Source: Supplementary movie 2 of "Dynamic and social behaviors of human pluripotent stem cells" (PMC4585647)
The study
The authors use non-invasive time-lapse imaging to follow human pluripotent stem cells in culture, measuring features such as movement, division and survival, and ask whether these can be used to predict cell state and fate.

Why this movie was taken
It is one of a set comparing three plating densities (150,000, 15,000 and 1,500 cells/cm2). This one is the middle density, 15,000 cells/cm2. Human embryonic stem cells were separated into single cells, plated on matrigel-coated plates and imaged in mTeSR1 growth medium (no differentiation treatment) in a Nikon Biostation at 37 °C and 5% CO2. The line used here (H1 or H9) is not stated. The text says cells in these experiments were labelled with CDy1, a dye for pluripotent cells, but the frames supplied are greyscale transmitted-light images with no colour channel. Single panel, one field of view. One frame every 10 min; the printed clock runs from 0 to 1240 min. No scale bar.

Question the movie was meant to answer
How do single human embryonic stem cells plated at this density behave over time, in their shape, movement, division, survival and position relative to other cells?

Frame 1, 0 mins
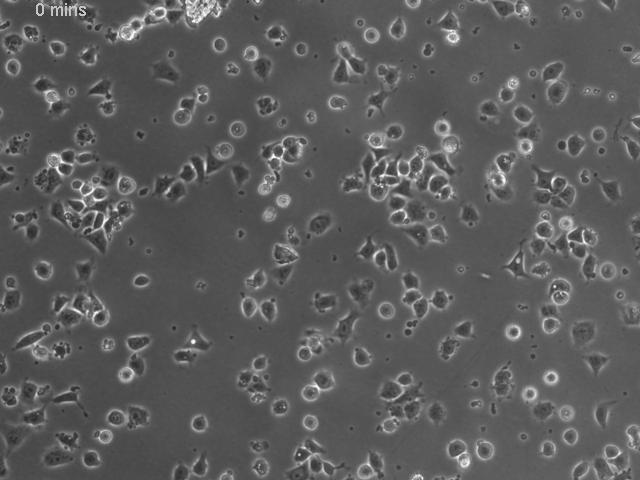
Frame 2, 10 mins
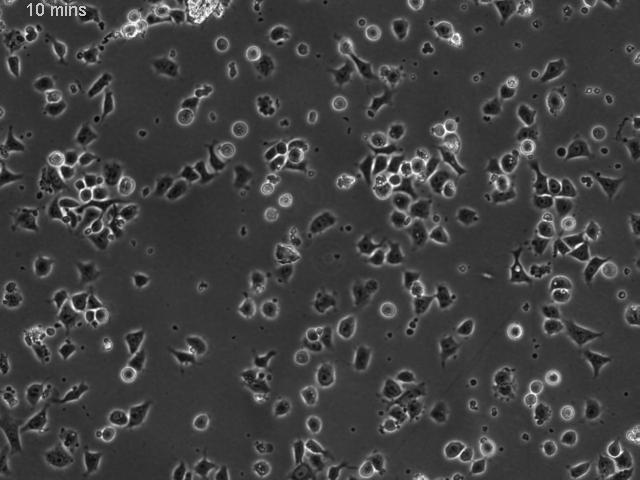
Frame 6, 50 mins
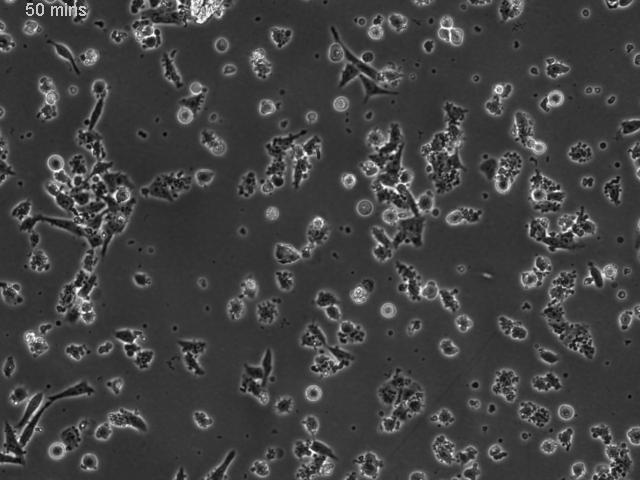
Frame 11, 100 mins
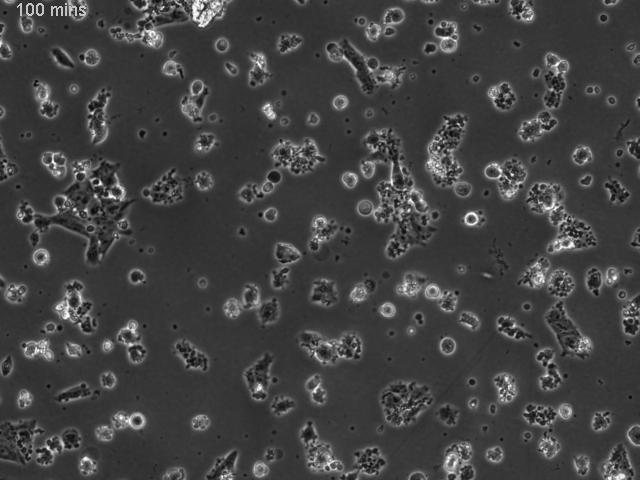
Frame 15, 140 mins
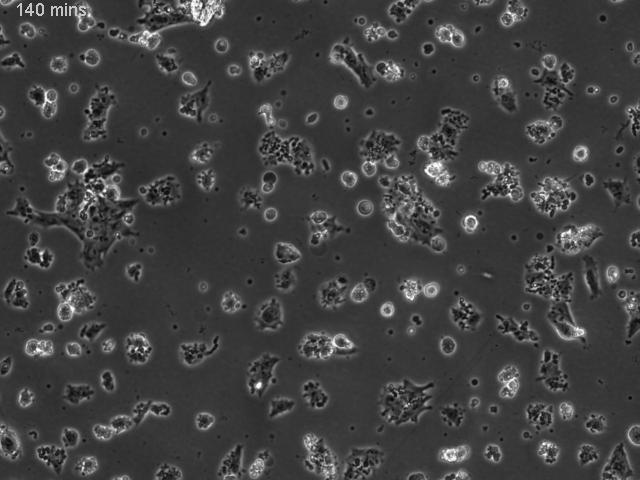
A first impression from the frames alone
Cells that had already spread collapse into blebs across the field within about 20 min. Frames: flattened, pointed cells are most extensive at 20-30 min. By 50 min most are knobbly and retracted, including many with neighbours. Knowledge: dissociated human embryonic stem cells bleb through Rho/ROCK-myosin contraction, usually before they have settled. Inference: collapse after spreading, in cells that do not touch one another, points to a shared trigger such as medium, temperature, inhibitor washout or a diffusible signal, rather than each cell's own timer. The background documents no trigger.

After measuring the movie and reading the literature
Stem cells bleb together, probably after drug removal
In one movie, human embryonic stem cells that had flattened onto their dish pulled in and bubbled at the surface nearly together, mostly 40-60 minutes into filming; the paper's Methods say a drug that blocks such contraction was removed just before imaging, which is the likely but untested cause.

What could not be tested comes first. The cause needs a timed washout with inhibitor-kept and sham-exchange controls; none exists here. The indirect test, repetition under the same general protocol, came out against a simple answer: 0 of 4 other pluripotent movies show the wave.

Human embryonic stem cells normally contract and bleb when separated, and a ROCK inhibitor lets them settle. In this movie cells are already flattening at time zero and spread further for about half an hour. Then, mostly between 40 and 60 min, flat cells across the field pull in and become covered in round blebs.

The change is real. Image shift, focus and brightness barely move at onset. A texture score trained on one half of the field rises in the other from 0.43/0.41 at 30 min to 0.59/0.54 at 60 min. Of all 147 occupied tiles, 134 rise; of 25 scorable random strips, 24 show flat cells turning blebbed or rounded by 80 min, by my unblinded eye. Onset is at 40-60 min in 66 of 87 switching tiles. It is not perfectly synchronous: some cells bleb by 20-30 min and a few stay smooth past 80. In 3 of 16 hand-picked strips cells are flat again by 150-200 min, so it is not simply death.

The first reader proposed a shared trigger. The paper documents one: thiazovivin for 30 min, change to plain medium, then imaging. Returning contractility is the leading explanation, about 68%. That hESC blebbing needs myosin II is shown elsewhere (PMC6414319); for this wave it is untested.

Against it, movies 1, 3a, 4a and 11 show no wave, although movie 11 has scattered blebbing and 3a has only about three spread cells. Either timing or residual drug differed, or a run-specific handling stress was also needed. A diffusible signal is unnecessary: adjacent tiles are only slightly alike (p=0.023), as shared clumps could give.

The paper does not describe the collapse in the text read. Supp. Fig. S1, which cites this movie, samples 0, 24 and 66 h; Fig. 3f plots only migration direction at this density; Fig. 1 skips 50 min.

Verdict: the observation holds in this one field; the shared trigger is supported and most likely ordinary washout; a new signal is not supported. What remains new is small: spread cells going back to blebbing nearly together.

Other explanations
1. Run-specific handling stress (temperature or pH on entering the Biostation, shear, calcium-free PBS, CDy1 or its light), alone or needed on top of washout: about 23%. For: 0/4 other movies with nominally the same washout show a wave. Against: cells kept spreading for the first 30-40 min of filming. A probable wash at 720-730 min (floating cells vanish; one event) is followed by no wave, but those cells were by then in colonies. No test separates this from washout.

2. Diffusible or contact-relayed signal: about 5%. For: adjacent tiles differ by 13.1 min versus 15.9 shuffled (p=0.023); weak left-right trend (rho -0.22, p=0.04). Against: tiles share cells and clumps; cells without visible contact convert in the same window; no convincing front.

3. Independent cell timers with no common trigger: about 3%. For: onset from about 20 to 70 min or later; 16/87 tiles at 70 min or later. Against: 66/87 at 40-60 min.

4. Apoptosis as the main event: about 1%. Against: 3/16 strips re-flatten and colonies form later. Several cells stay rounded, so death of a fraction is not excluded; fates were not tracked.

5. Focus, contrast or splice artefact: well below 1% (blebs resolved).

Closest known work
Nearest opened: PMC6414319 (passages). Same: hESC dynamic, non-apoptotic blebbing on Matrigel in mTeSR in a BioStation in the first hours; stopped by blebbistatin. Differs: there freshly dissociated cells bleb and then attach. Left as new: already spread cells returning to blebbing nearly together, seen in one field.

PMC4110749 (opened by passages): time-lapse after hESC plating; Y-27632 improves survival; cites Chen, Ohgushi and Walker 2010 for actin-myosin contraction in dissociation death. No washout collapse in the passages returned.

PMC2904346 (recalled as Chen 2010): not in the open collection, untested. PMC5428844: seen in search only, not opened. My searches match titles and abstracts, so a washout description inside a paper could be missed.

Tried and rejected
Whole-frame fine texture and dark-blob counts: right direction, weak. A random-forest version gave no output; first logistic run crashed. Automated isolated-cell segmentation kept 3 cells, so 16 strips were hand-picked; to limit selection bias I added 32 random strips and all occupied tiles. Classifier carried to other movies is flat, but baselines of 0.54-0.61 already equal the blebbed level, so it cannot show absence; that rests on viewing sampled frames. A travelling front was sought and not convincingly found.

